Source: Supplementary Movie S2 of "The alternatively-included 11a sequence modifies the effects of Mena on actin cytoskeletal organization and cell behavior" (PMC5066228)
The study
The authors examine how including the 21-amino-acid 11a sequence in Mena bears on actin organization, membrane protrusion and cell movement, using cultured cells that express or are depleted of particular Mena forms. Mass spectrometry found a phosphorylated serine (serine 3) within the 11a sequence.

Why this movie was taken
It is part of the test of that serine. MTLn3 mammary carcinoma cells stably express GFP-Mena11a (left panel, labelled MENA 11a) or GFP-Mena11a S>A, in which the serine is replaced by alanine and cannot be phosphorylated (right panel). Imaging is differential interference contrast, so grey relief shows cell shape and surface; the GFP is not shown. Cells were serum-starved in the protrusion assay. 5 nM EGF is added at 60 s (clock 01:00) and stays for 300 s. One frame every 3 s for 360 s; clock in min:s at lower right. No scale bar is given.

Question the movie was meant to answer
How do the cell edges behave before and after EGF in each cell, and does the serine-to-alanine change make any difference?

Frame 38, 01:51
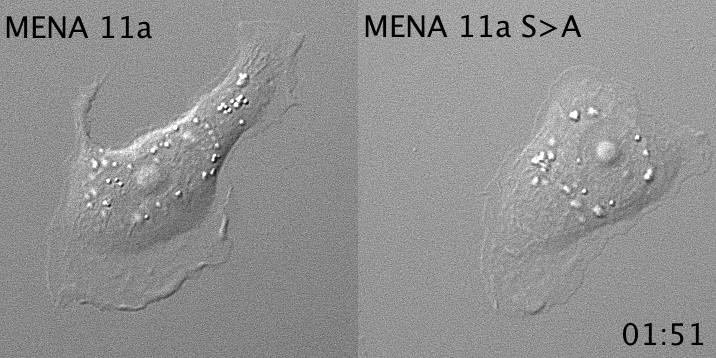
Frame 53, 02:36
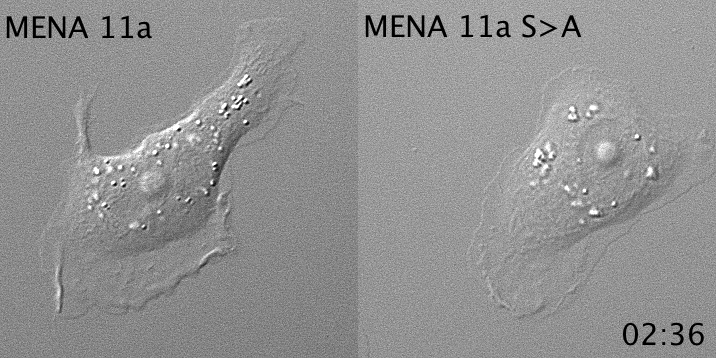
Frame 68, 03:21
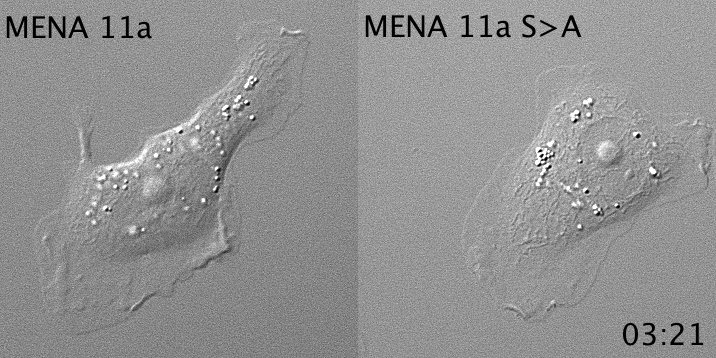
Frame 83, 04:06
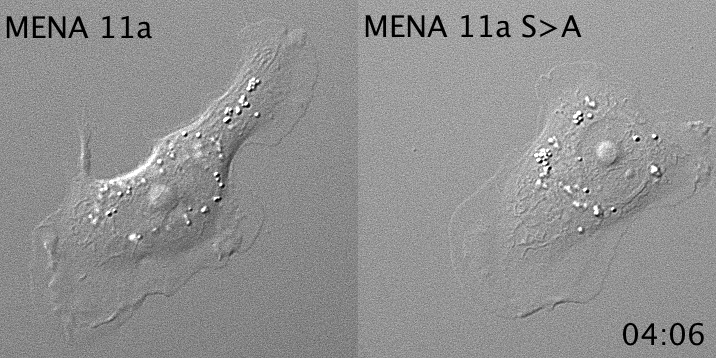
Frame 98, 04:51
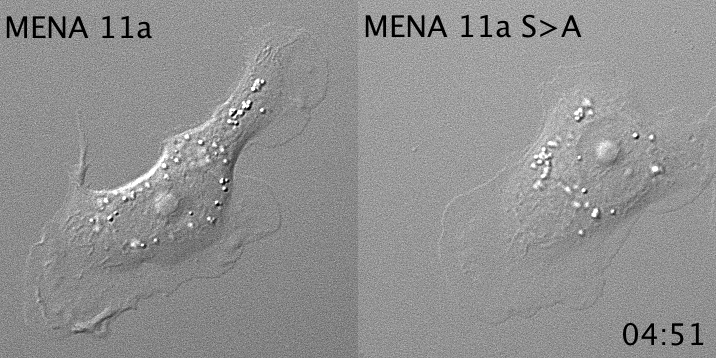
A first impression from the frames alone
Each lamella corner alternates between ruffle and spreading sheet, and the two corners are out of step. Seen: the far basal corner raises a ridge from about 02:03. A thin veil then passes beyond it (about 02:20 to 04:40), and the corner folds back into a tall ridge from about 05:06. The flank corner raises its ridge earlier (about 01:30) but sends out its veil later (03:36 to 04:51), then lifts a low rim by about 05:36. The basal corner also had a raised rim at 00:45, before EGF. The margin between the corners folds back meanwhile. The notes treat this as local adhesion success or failure, but the repeated order suggests a cycle. Established elsewhere: lamellipodia can cycle through protrusion, ruffling and renewed protrusion, and actin edges can behave as excitable systems. Inference: EGF may strengthen or reset an existing corner cycle, with the corners competing for actin, Mena or membrane tension. If so, wild-type Mena11a differs from S>A in edge persistence rather than in ability to protrude. Only about one cycle per corner is visible, so true periodicity is not shown.

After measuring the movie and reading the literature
Local ruffle-then-spread bouts, not alternating corners
In one carcinoma cell carrying the actin regulator Mena11a, two corners of the cell edge each fold up into a ridge and then push out a new thin sheet after growth factor, but their pushing overlaps as often as chance predicts, so this looks like ordinary local edge folding of the kind the paper already reports as failed, short-lived protrusions.

After EGF, stretches of this Mena11a cell's edge lift into a ridge, the ridge slides rearward, and a thin new sheet grows out beyond it. That is real at both corners: ridge relief at the basal corner rises from about 5 to 38 and later 45, at the flank from 5 to 30, while empty background stays near 4. Kymographs separate ridge from new edge. Focus wanders but explains little.

The description needs trimming. The "basal corner" is several margins. The pre-EGF ridge was on the lower one, the 02:03 ridge on the left one, and the lower margin was already growing while the left was folded. Only the left margin clearly folds twice after EGF. By 6:00 all four traced basal lines have refolded and neither traced flank line has.

Alternation is not supported. Basal sheets advance within 108-309 s (apart from one earlier bout), flank sheets from about 180 to 306-354 s. Across eight line pairs both corners push together for 72-132 s, within 15 s of chance; edge-speed correlations are zero to weakly positive. Ridge relief does show a strong lagged correlation, but 29% of random surrogates match it. With one cell and one or two folds per place, coupling cannot be firmly excluded; it is simply not shown. An EGF reset cannot be judged from one pre-EGF event, and competition for actin or tension was not measured.

Nor is folding special to wild-type Mena11a. The S>A cell folds one margin at about 125-170 s, then spreads, and refolds its lower margin at about 3:27-4:27. The GFP cell turns a ridge into a smooth sheet. A perimeter scan, scored by eye, found refolding on about 7 of 12 lines in the other Mena11a cell, but only 2-3 lines here against about 2 in S>A. This pair alone therefore does not establish the genotype difference.

The paper's population data do. It reports flat sheets in S>A, failed protrusions in Mena11a, and longer protrusion time and persistence in S>A without a velocity change. Figure 7B appears to show this cell, and Figure 7D plots fold, regrowth and second fold; Figures S3 and S4 add velocity and S>D data. Rearward lifting with excess Ena/VASP is described, and excitable lamellipodia modelled.

Best reading, about 80% and inferred: independent local bouts of poorly persistent protrusion. The cause is untested, and a local refractory cycle needs longer films.

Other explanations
(1) Corners coupled or competing for actin, Mena or tension. Tests needed: anti-phase edge motion over many cycles; perturbation. For: different onsets, middle margin folded or retracting while corners spread, lagged relief correlation. Against: chance-level overlap in 8 line pairs, surrogate p 0.29. About 4%.
(2) Local refractory or excitable cycle, corners independent. Test needed: recurrence over 15-20 min. For: left margin ridges near 150 and 345 s; published models. Against: 1-2 folds per place, none on flank twice as a clear fold-sheet-fold. About 10%.
(3) EGF resets a pre-existing cycle. Needs several pre-EGF cycles; there is 1 event at 1 place. Ridge-to-sheet turns scatter over 108-183 s, no common reset. About 3%.
(4) Focus artefact: weak correlation, coherent tracks. Under 2%.
(5) Ridge-then-sheet or refolding is special to wild-type Mena11a: contradicted by S>A and GFP margins. About 1% as an exclusive feature.

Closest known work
NEAREST: PMC5066228 (source; opened). Same cell line, apparently the same cell, same persistence conclusion and a kymograph with fold, regrowth and second fold. What remains is only a comparison between two corners, which found no coupling.
PMC7239657 (opened, passages): summarises Bear et al. 2002, excess Ena/VASP gives longer, less branched filaments 'prone to lifting rearwards during membrane ruffling'. Same lift-back, different proteins and cells.
PMC3914813 (opened, passages): excitable model of repeated lamellipodia from random local nucleation with a refractory phase; reviews protrusion-retraction cycles. No Mena, other cells.
PMC4029798 (opened, passages): Rac1-induced extension then peripheral ruffling in PC-3 carcinoma cells; no corner comparison.
PMC4167701 (opened, passages): local protrusion-retraction cycles in REF52 fibroblasts (about 38 s out, 28 s back), myosin-dependent; faster.
PMC3237434 (opening only): corner-biased lamellipodia on square islands; not phase.
PMC7380942, PMC8942371, PMC10297213 (openings only): Rho GTPases in protrusion-retraction or ruffling.

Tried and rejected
Free threshold edge tracer jumped to ridges, noise and labels; its velocity correlation was discarded. Rays from one centre missed corners at some angles, replaced by lines across each margin. Lagged relief correlation looked strong but surrogates match it in 29% of runs. My first draft said refolding sets Mena11a cells apart in both movies: dropped after an 18-line perimeter scan of all 5 cells, scored by eye and unblinded, found clear refolding on about 7 of about 12 lines in S1 Mena11a, 2-3 in this Mena11a cell, about 2 in S>A, 1 in GFP and 1-3 in Mena. Edges also retract without a ridge in S>A and GFP. The scan has few independent events and supports no statistic.

